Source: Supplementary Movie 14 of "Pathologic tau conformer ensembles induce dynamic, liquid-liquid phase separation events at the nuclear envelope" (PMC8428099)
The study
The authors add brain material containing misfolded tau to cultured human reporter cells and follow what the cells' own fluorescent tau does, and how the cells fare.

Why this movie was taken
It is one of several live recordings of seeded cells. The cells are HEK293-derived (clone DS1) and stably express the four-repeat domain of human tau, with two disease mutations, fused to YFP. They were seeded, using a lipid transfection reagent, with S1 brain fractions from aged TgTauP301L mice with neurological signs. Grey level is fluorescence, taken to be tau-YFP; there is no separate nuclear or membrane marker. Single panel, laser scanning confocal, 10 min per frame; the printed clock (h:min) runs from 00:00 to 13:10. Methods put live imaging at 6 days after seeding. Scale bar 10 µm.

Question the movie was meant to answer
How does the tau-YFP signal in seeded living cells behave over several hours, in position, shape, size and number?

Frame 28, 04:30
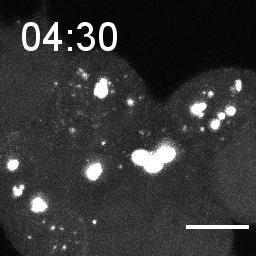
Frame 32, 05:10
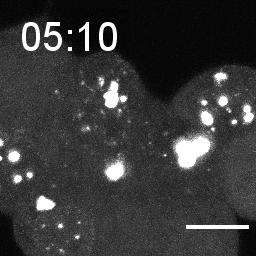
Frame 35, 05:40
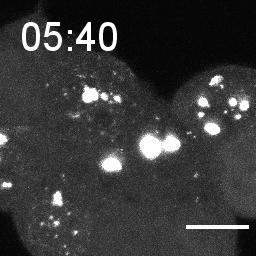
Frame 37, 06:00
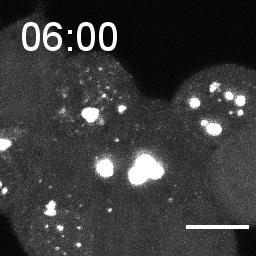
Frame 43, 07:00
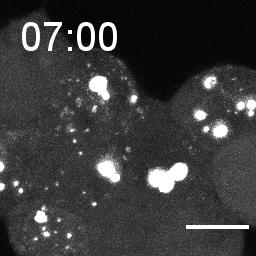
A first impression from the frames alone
Smooth bodies coalesce slowly while lobed bodies in the same field never do. The pair touching from 03:30 loses its notch by 05:00 and stays a smooth oval for almost three hours. The largest assembly, by contrast, keeps three distinguishable lobes from the first frame to at least 12:00, despite constant contact. By general knowledge, rounding after contact suggests viscous or gel-like material, and persistent necks suggest solid material. I infer two tau-YFP states, perhaps set by compartment: nuclear for the smooth bodies, cytoplasmic for the lobed ones. The single plane leaves overlap possible, and at 08:10 the oval looked smaller, so its later identity is uncertain.

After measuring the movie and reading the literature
One tau pair merges; a larger cluster doesn't
In one seeded cell one pair of small tau blobs appears to merge into a smooth oval in about an hour, while one larger clump nearby does not round up in 13 hours and one pair of larger round blobs in another movie also stays two for ten hours, so size or age could explain the difference as well as cell compartment.

The decisive tests cannot be run on these files: no photobleaching or mixing of these bodies, no z-stack, no nuclear marker, and every body is saturated. What follows rests on outlines.

Cells seeded with misfolded tau gather their own fluorescent tau into bright bodies. The first reader saw two small bodies coalesce while a large clump stayed lobed, and inferred two materials, perhaps nuclear and cytoplasmic.

One pair probably merges. Partners of 82 and 44 px meet, part and meet again. After frame 24 they stay joined, solidity rises from 0.73 to 0.95 at frame 31, and the outline is single-lobed in 19 of 20 frames to frame 50. Rounding takes about an hour. Against this, the same pair looked smooth at frame 18 and was two at 19; the notch loss is clear at two of four thresholds; and area is above the conserved-volume value until frames 49-50. The oval cannot be followed further.

The large clump does not round up in 13 h, but it was overdescribed: three lobes separate in 7 of 80 frames, and it looks smooth for spells before lobes return, rearranged from a trefoil to a chain. Its lobes are only about twice as wide as the merging partners, so simple scaling would predict rounding in about two hours. That it is stiffer is inference.

Smooth does not guarantee merging. Of three smooth contact pairs followed in the same cell, one merged, one parted and one was unmerged after 80 min. In Movie 11 a smooth pair inside a nuclear-like rim meets at frame 16 and is still two at frame 81. This is one pair; contact is interrupted, the longest joined run being 2 h 10 min. These bodies, 116-123 px and growing, are larger than the partners that merged, so the case speaks against compartment but not against size. Movie 10 shows one small nuclear pair joining and still relaxing after 17 min. The unseeded control has no bright bodies.

The paper shows this field as droplet fusion (Supp. Fig. 2c) and argues that larger bodies are amyloid-positive, less circular and turning solid (Fig. 3). Arrested merging of ageing condensates is known from simulation (PMC8924231). What is left is a timing for one merger and two cases of non-merging. I favour gel-like bodies that stiffen with size or age (about 55%); overlap in one plane is the main rival (about 25%), compartment is third (about 15%).

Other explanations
1. No fusion: overlap in one plane with saturation hiding the notch, about 25%. For: the same pair looked single at frame 18 and two at 19; the cluster looked smooth and then lobed again; area 126-165 px exceeds the conserved-volume value; notch loss is threshold-dependent. Against: 20 smooth frames in a moving cell, longer than any smooth run of the cluster seen by eye; area of 98-114 px at 49-50.

2. Two states set by compartment (nuclear smooth, cytoplasmic lobed), about 15%. Untested: no nuclear marker. For: the droplets lie inside a faint rim at frames 60-61; the cluster lies outside. Against: 1 of 1 Movie 11 pair inside a nuclear-like rim does not merge, and other smooth contacts in the same cell part or persist.

3. Same material, cluster held by cytoskeleton or perinuclear structures (or nuclear pairs held apart by chromatin), about 5%. For: lobes move like loosely linked beads; the Movie 11 pair repeatedly parts. No test available.

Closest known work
Nearest: PMC8428099 (source, opened in passages and figures): same movie, droplet fusion, size-linked ThS and falling circularity. Left as new: timing of one merger, one cluster that does not round, one larger pair that stays two.

PMC8924231 (opened in passages): simulations; hardening faster than fusion leaves aspherical arrested condensates, and larger droplets fuse more slowly. Same principle; not tau in cells.

PMC12934672 (opened in passages): tau biosensor cells; cytoplasmic aggregates coalesce into large ones, then nuclear ring, then nuclear-speckle aggregates. No fusion comparison in the passages shown.

PMC9934293 (opened in passages): speckle-type condensates as sites of tau growth; different question.

PMC11788481 and PMC8613291 (abstract openings only): condensates that do not coalesce; chromatin retards nucleolar merging.
Source ref. 41 (tau aggregate fusion and fission) was not found in the search.

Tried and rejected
My first draft called the Movie 11 pair size-matched with the merging pair: wrong. Its bodies (116-123 px) match the merged product, not the partners (82 and 44 px); it also called the contact about 10 h, but the longest unbroken run is 2 h 10 min.
Automatic tracking of the oval jumped to a neighbour at frame 40; replaced by positions checked by eye.
Intensity-based volume or mixing: all bodies saturated.
Threshold 252: ragged outlines.
Spliced or repeated frames: frame differences 11.8-23, none zero.
Movie 11 as the same field as this file: different field.
Two-body distances of 40 and 32.5 px at Movie 11 frames 60-61 in a check paired the wrong bodies; a check shows one joined object there.
Following the oval after frame 50: not possible.

